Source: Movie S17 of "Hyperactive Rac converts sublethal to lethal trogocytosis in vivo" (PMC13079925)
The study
The authors use the Drosophila ovary, where egg chambers consist of germline cells (nurse cells and an oocyte) surrounded by somatic follicle cells. They express a constitutively active form of the small GTPase Rac (RacG12V) in a small group of follicle cells called border cells, and ask how this affects the border cells and the rest of the egg chamber.

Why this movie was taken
It is part of a set of tests of cellular stress and degradation markers; Movie S16 is the matching control (UAS-LacZ in place of RacG12V). Genotype: slboGal4 driving UAS-RacG12V and UAS-PH(PLCδ)-GFP. Green is the PH-GFP membrane marker in slboGal4-expressing cells, which include border cells. Magenta is MitoSOX, a dye that reports mitochondrial superoxide. Single panel, live imaging, one frame every 3 min; the printed clock runs from 00:00 to 01:42 (hours:minutes, from the frame count and interval). A scale bar is drawn, but its length is not given in the movie caption (50 µm in the corresponding figure panels).

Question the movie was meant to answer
Does the MitoSOX signal change over time in these egg chambers, and if so, where and when?

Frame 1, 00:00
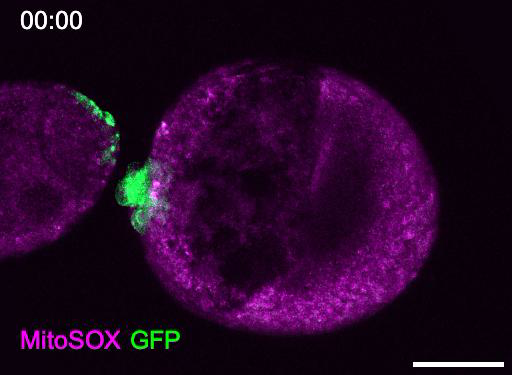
The unit here is an egg chamber: nurse cells feed an oocyte through ring canals, and a follicular epithelium encloses both. Normally, at stage 9, the border cells leave the anterior epithelium as a small cluster and squeeze between nurse cells to the oocyte over several hours, using Rac to build actin protrusions locally at the front. RacG12V stays GTP-bound, so that spatial control is lost; in earlier work constitutively active Rac severely impaired this migration (PMC9858088). The movie asks whether mitochondrial superoxide also rises, and whether any rise stays in the Rac-expressing cells or reaches germline and follicle cells that do not express it.

At the start, the main chamber is intact but rounder than a typical stage 9–10 chamber. The PH-GFP-positive cells, presumably border cells, sit at its presumed anterior pole and bulge outward rather than lying among the nurse cells. MitoSOX is modest and granular, strongest in a broad band beneath the posterior surface that is too deep for follicle cells alone and is probably oocyte cytoplasm; the thin outer layer is dimmer. The nurse-cell interior is weakest, with dark areas that probably include nuclei. A few brighter MitoSOX spots lie beside the GFP-positive cells, perhaps early local stress, though one frame cannot separate that from uneven dye uptake. The neighbouring chamber also carries PH-GFP cells at its facing end, and its germline has even MitoSOX, weaker than the main chamber's posterior band but stronger than its nurse-cell interior.

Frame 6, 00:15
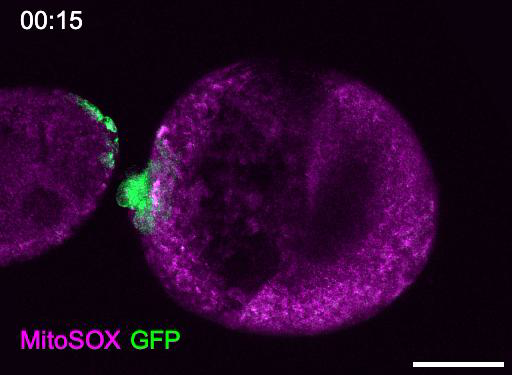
The Rac-expressing cells stay at the anterior pole, still without any inward move between the nurse cells, but their membrane now reaches further along the chamber's edge. From about 00:06, faint PH-GFP extends from the base of the bulging cluster along the anterior margin toward the separate MitoSOX spot on the shoulder, and it persists. Unrestrained Rac probably drives broad, sheet-like protrusion here, although a slight focal shift bringing more of these cells into the plane could contribute, since the interior texture and the nurse cell–oocyte boundary also change.

The MitoSOX spots at the cluster base persist and lengthen into a short streak, and the shoulder spot grows somewhat. Their persistence argues against random flicker and fits mitochondrial superoxide concentrated in or beside the GFP-positive cells, without settling which. The rest of the chamber is also very slightly brighter, by roughly 5–10% on average and mainly in the deeper germline rather than the outer layer, which alone would not distinguish rising superoxide from continuing dye uptake or oxidation.

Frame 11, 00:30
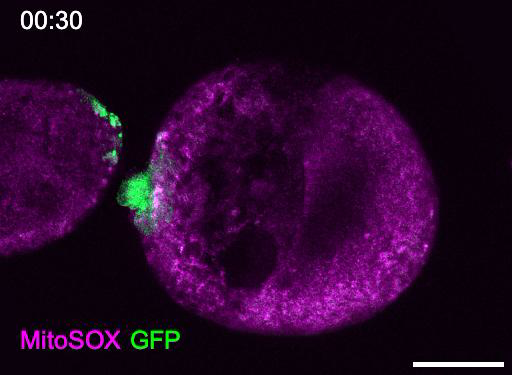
The Rac-expressing cells remain stalled at the anterior pole: the bulging cluster and its thin margin of PH-GFP membrane hold their position, and none enters between the nurse cells. The spread seen by 00:15 has therefore largely plateaued, which fits persistent Rac activity without productive, directed migration. MitoSOX at the cluster base is about a tenth brighter than at the start and overlaps PH-GFP more closely, so superoxide within the expressing cells is somewhat more plausible, though adjoining nurse cells or stretched follicle cells could still contribute.

In the germline, a round, MitoSOX-poor area, probably a nurse-cell nucleus, becomes sharply outlined from about 00:21, and brighter granules appear in the cytoplasm near it. These could be mitochondria producing more superoxide, although the nucleus sharpening suggests a focal shift contributes. Germline signal is now up broadly: about 15% deep among the nurse cells, about a quarter deep in the oocyte, and under a tenth in the already bright posterior band. Since MitoSOX climbs just as fast in the LacZ control chamber over these minutes, accumulation of oxidised dye probably explains much of this even, shared part.

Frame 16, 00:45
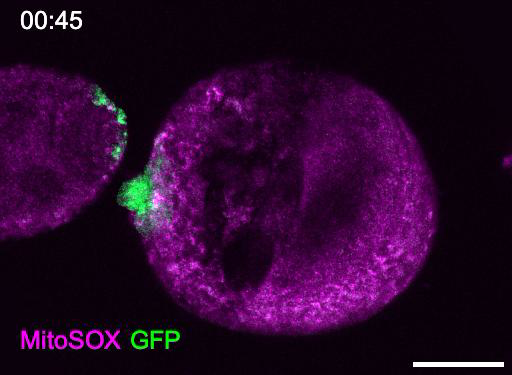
The Rac-expressing cells remain stalled at the anterior pole, and MitoSOX at their base persists without a clear further rise. The new local change is in the germline region away from them. Near the anterior-lateral margin, a faint loop of MitoSOX appears by about 00:33–00:36, and by 00:45 it and an adjacent streak are among the brightest spots in the chamber. With no detectable PH-GFP there, this could be superoxide rising outside the expressing cells, in nurse cells or the stretched follicle cells over them. Clustering of mitochondria, or their entry into the focal plane, could produce the same local brightening.

Beside the dark nurse-cell nucleus, scattered granules give way to a diffuse patch from about 00:39. This probably reflects cytoplasmic rearrangement plus some focal shift; the nucleus itself keeps excluding MitoSOX. Behind these local events the whole germline keeps brightening slowly, now by about a third deep among the nurse cells and about 40% deep in the oocyte, with the chamber as a whole up by about a fifth. In the neighbouring chamber the PH-GFP patches have gained about a quarter more MitoSOX, while its germline has gained less than a tenth.

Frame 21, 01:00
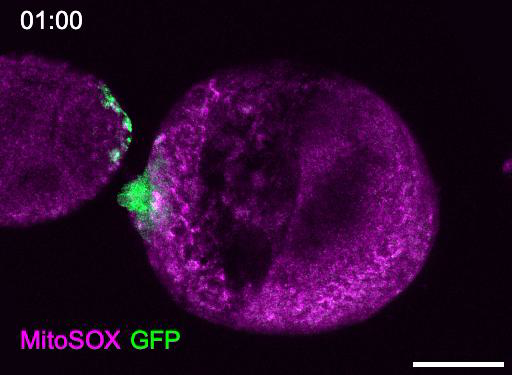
The nurse cells are where the chamber's texture is changing, while the Rac-expressing cells stay stalled at the anterior pole with a stable MitoSOX focus at their base. The anterior germline, which carries no detectable PH-GFP, becomes coarser. From about 00:48, MitoSOX granules beyond the cluster gather into short chains and a net-like pattern, setting off an anterior band from the darker interior. Mitochondria are probably clustering in the nurse-cell cytoplasm. Nurse cells of the LacZ control also brighten by this time but keep a smooth, even signal, so the coarsening, more than the brightening, is what sets this chamber apart. The earlier loop thins to a streak and its neighbour becomes a diffuse patch, so those two spots alone are weak evidence for a sustained local rise.

The nurse-cell nucleus stays dark and separate, with a ragged edge where bright granules crowd its lower-anterior side, so there is no sign here that the nucleus has broken down. The oocyte interior is about half again as bright as at the start and the posterior band about a tenth brighter. In the neighbouring chamber, MitoSOX overlaps the PH-GFP patches clearly by 01:00, up by about half, whereas its germline is up by less than a sixth.

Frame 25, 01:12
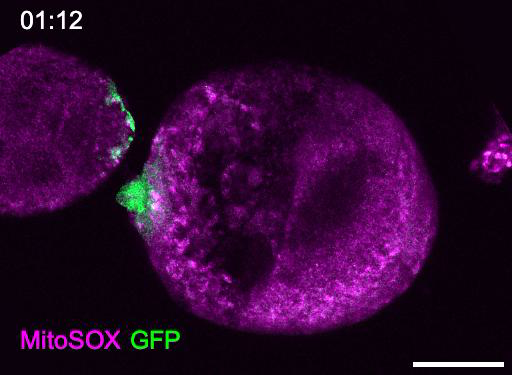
The nurse cells keep reorganising at the anterior, while the stalled Rac-expressing cells and the MitoSOX focus at their base hold steady. Between 01:00 and 01:12 the net-like MitoSOX pattern beyond the cluster breaks into coarser clumps, and the band's inner edge becomes less sharp. This suggests nurse-cell mitochondria are still clustering and moving, since the band's overall brightness does not rise in this interval.

Deeper in, granules now line one side of a round area around a brighter central spot. The spot itself is older: it has been visible among the nurse cells since about 00:15 and has slowly brightened, so only the granular rim is new. The arrangement resembles perinuclear mitochondria around a nurse-cell nucleus with its nucleolus, though that is a guess. The dark nucleus near the oocyte boundary regains a smoother outline, which fits a small change in focus or in the granules pressed against it.

At the posterior, granules line up more distinctly beneath a dimmer outer layer, probably oocyte cortex under follicle cells, and continue their slow rise, now about 15% since the start. A separate, strongly MitoSOX-positive cell clump drifts in beyond the posterior pole; it is not part of this chamber's response.

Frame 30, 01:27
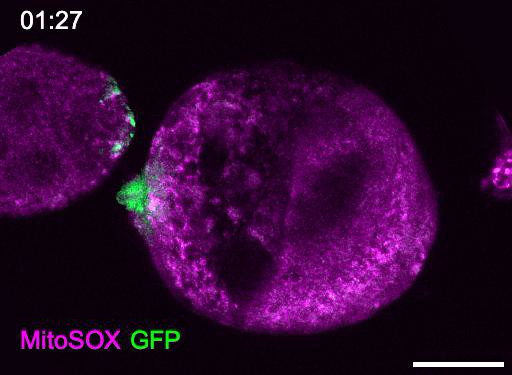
The nurse cells show the clearest change, while the Rac-expressing cells stay stalled and the MitoSOX focus at their base begins to fade slightly. Anterior MitoSOX spreads: by 01:27 granules form a coarser mesh across the anterior-lateral shoulder, where only a streak and scattered spots stood out at 01:12. Deeper in, a second granular arc curves around another pale, round area at about 01:15–01:21, and the first rim around the bright spot remains until about 01:21 before breaking into separate clumps around dark gaps by 01:27. Nurse-cell mitochondria are probably gathering around nuclei and then clustering, perhaps with more of them producing superoxide, but the dark nucleus beside the oocyte also becomes broader and more distinct, so some focal shift remains likely.

The posterior continues its gradual rise rather than starting one: granules in the probable oocyte cortex are nearly a fifth brighter than at the start and clumpier, and the deeper oocyte is up by about 70%. From about 01:15 a bright spot persists at the posterior-lateral edge, probably in a follicle cell without detectable PH-GFP; a spot of similar brightness lay near there at 00:18–00:30, so it is weak evidence for a new event. The oocyte of the LacZ control also brightens, so this posterior rise need not come from Rac.

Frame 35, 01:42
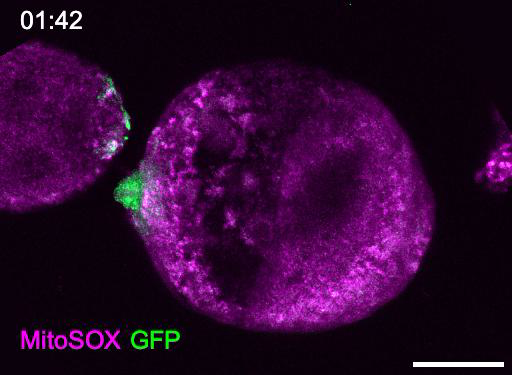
The nurse cells' MitoSOX pattern becomes more fragmented still. By 01:42 the anterior mesh has condensed into coarser, brighter clumps, especially on the shoulder, and irregular MitoSOX clumps stand apart in the dark interior. Clustering mitochondria, probably with more superoxide in some, would explain this in cells outside the PH-GFP-positive group. The dark nucleus beside the oocyte persists but its outline softens from about 01:33, and the nurse cell–oocyte boundary blurs by the end. Germline deterioration is possible, but a focal shift could soften both.

The Rac-expressing cells never enter the germline. MitoSOX at their base spreads into a diffuse signal alongside PH-GFP: its peak drops while the area around it is brighter. The posterior band levels off about a sixth above its starting value. In the neighbouring chamber, MitoSOX at the PH-GFP patches is about twice its starting value and its germline is up by roughly a quarter.

Overall, the chamber has brightened by about 37%, and the change has two parts. The slow, general rise also occurs in the LacZ control chamber, where nurse cells and oocyte brighten at least comparably in proportion to where they began, except deep in the oocyte. The clumping of nurse-cell signal does not: the control's nurse cells stay smooth while its border cells move forward among them. Clumping is therefore the better candidate for an effect of Rac, though one chamber of each genotype cannot establish it.

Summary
Border cells normally use locally controlled Rac to pull themselves between nurse cells toward the oocyte; RacG12V removes that control. Here the PH-GFP-positive cells, presumably border cells, bulge from the anterior pole throughout and never enter the germline, whereas the cluster in the LacZ control is already among the nurse cells and advances. By 00:15 their membrane extends along the anterior margin, and then this spread plateaus. By 01:42 the bulge has a more tapered outline at about the same size, with dimmer PH-GFP.

MitoSOX is already focal at the cluster base and shoulder at 00:00. The basal focus is brightest around 00:30–01:00 and becomes more diffuse late. Behind it, signal rises slowly across the whole chamber, by about 37% on average: about two thirds deep among the nurse cells, three quarters deep in the oocyte and a sixth in the bright posterior band. From about 00:33, and more broadly after 00:48, signal in the anterior nurse-cell region, probably including overlying stretched follicle cells, gathers into chains and then coarse, brighter clumps by 01:42. Deeper clumps also separate between dark gaps. The dark nurse-cell nucleus persists throughout; its outline softens and sharpens, so a focal shift contributes to some of these changes.

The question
Yes. MitoSOX rises gradually throughout the germline from 00:00 to about 01:30 and then levels off, with an early focus at the base of the Rac-expressing cells and increasing clumping in the anterior nurse cells (coarser at 01:00 and 01:12, most clumped at 01:42). The gradual rise is not specific to RacG12V: in the LacZ control (Movie S16) the oocyte brightens by about a third and nurse-cell regions by three quarters or more from their own starting values, so dye accumulation, oxidation during imaging or normal metabolism could explain much of it. The clumping is different. Relative to local brightness, the coarseness of nurse-cell signal increases by about two thirds here (from about 0.16 to 0.26), while control nurse cells stay smooth (about 0.07–0.15, without comparable coarsening). That fits mitochondrial reorganisation, perhaps with locally higher superoxide, but MitoSOX alone cannot separate the two. A single plane cannot separate nurse cells from overlying follicle cells, this chamber was already coarser at 00:00, and the two movies may differ in staining, stage and display scaling, so attribution to Rac requires more chambers.

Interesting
1. The nurse cell–oocyte boundary moves anteriorly by about 12–15 µm (taking the bar as 50 µm) while the chamber's outline changes by only about 2%. The control boundary also moves anteriorly, by roughly 9 µm, so ordinary oocyte growth may explain much of it; nurse-cell shrinkage or rolling could add to it. Confidence is moderate for the shift, low for its cause; volumetric imaging with a germline membrane marker would decide.

2. MitoSOX at the neighbouring chamber's PH-GFP patches doubles over the movie, already rising by 00:27–00:45, while its germline gains only about a quarter and PH-GFP does not brighten. Expressing cells may become stressed before the germline. If the chambers share an ovariole, these could be posterior follicle cells rather than border cells; the control shows PH-GFP in posterior follicle cells too. Confidence is high for the rise, low for its cause; test with cell-identity markers, LacZ controls and staged chambers.

3. A round spot among the nurse cells is visible from about 00:15 and brightens to the end; a granular rim forms beside it around 01:12 and breaks up by 01:27. It could be a nucleolus within a nucleus lined by mitochondria. Oxidised MitoSOX-type dyes bind DNA and double-stranded RNA and become brighter there (PMC6278870), so not all signal need be mitochondrial. Confidence is low; co-image nuclear and mitochondrial markers with a genetically encoded redox sensor.

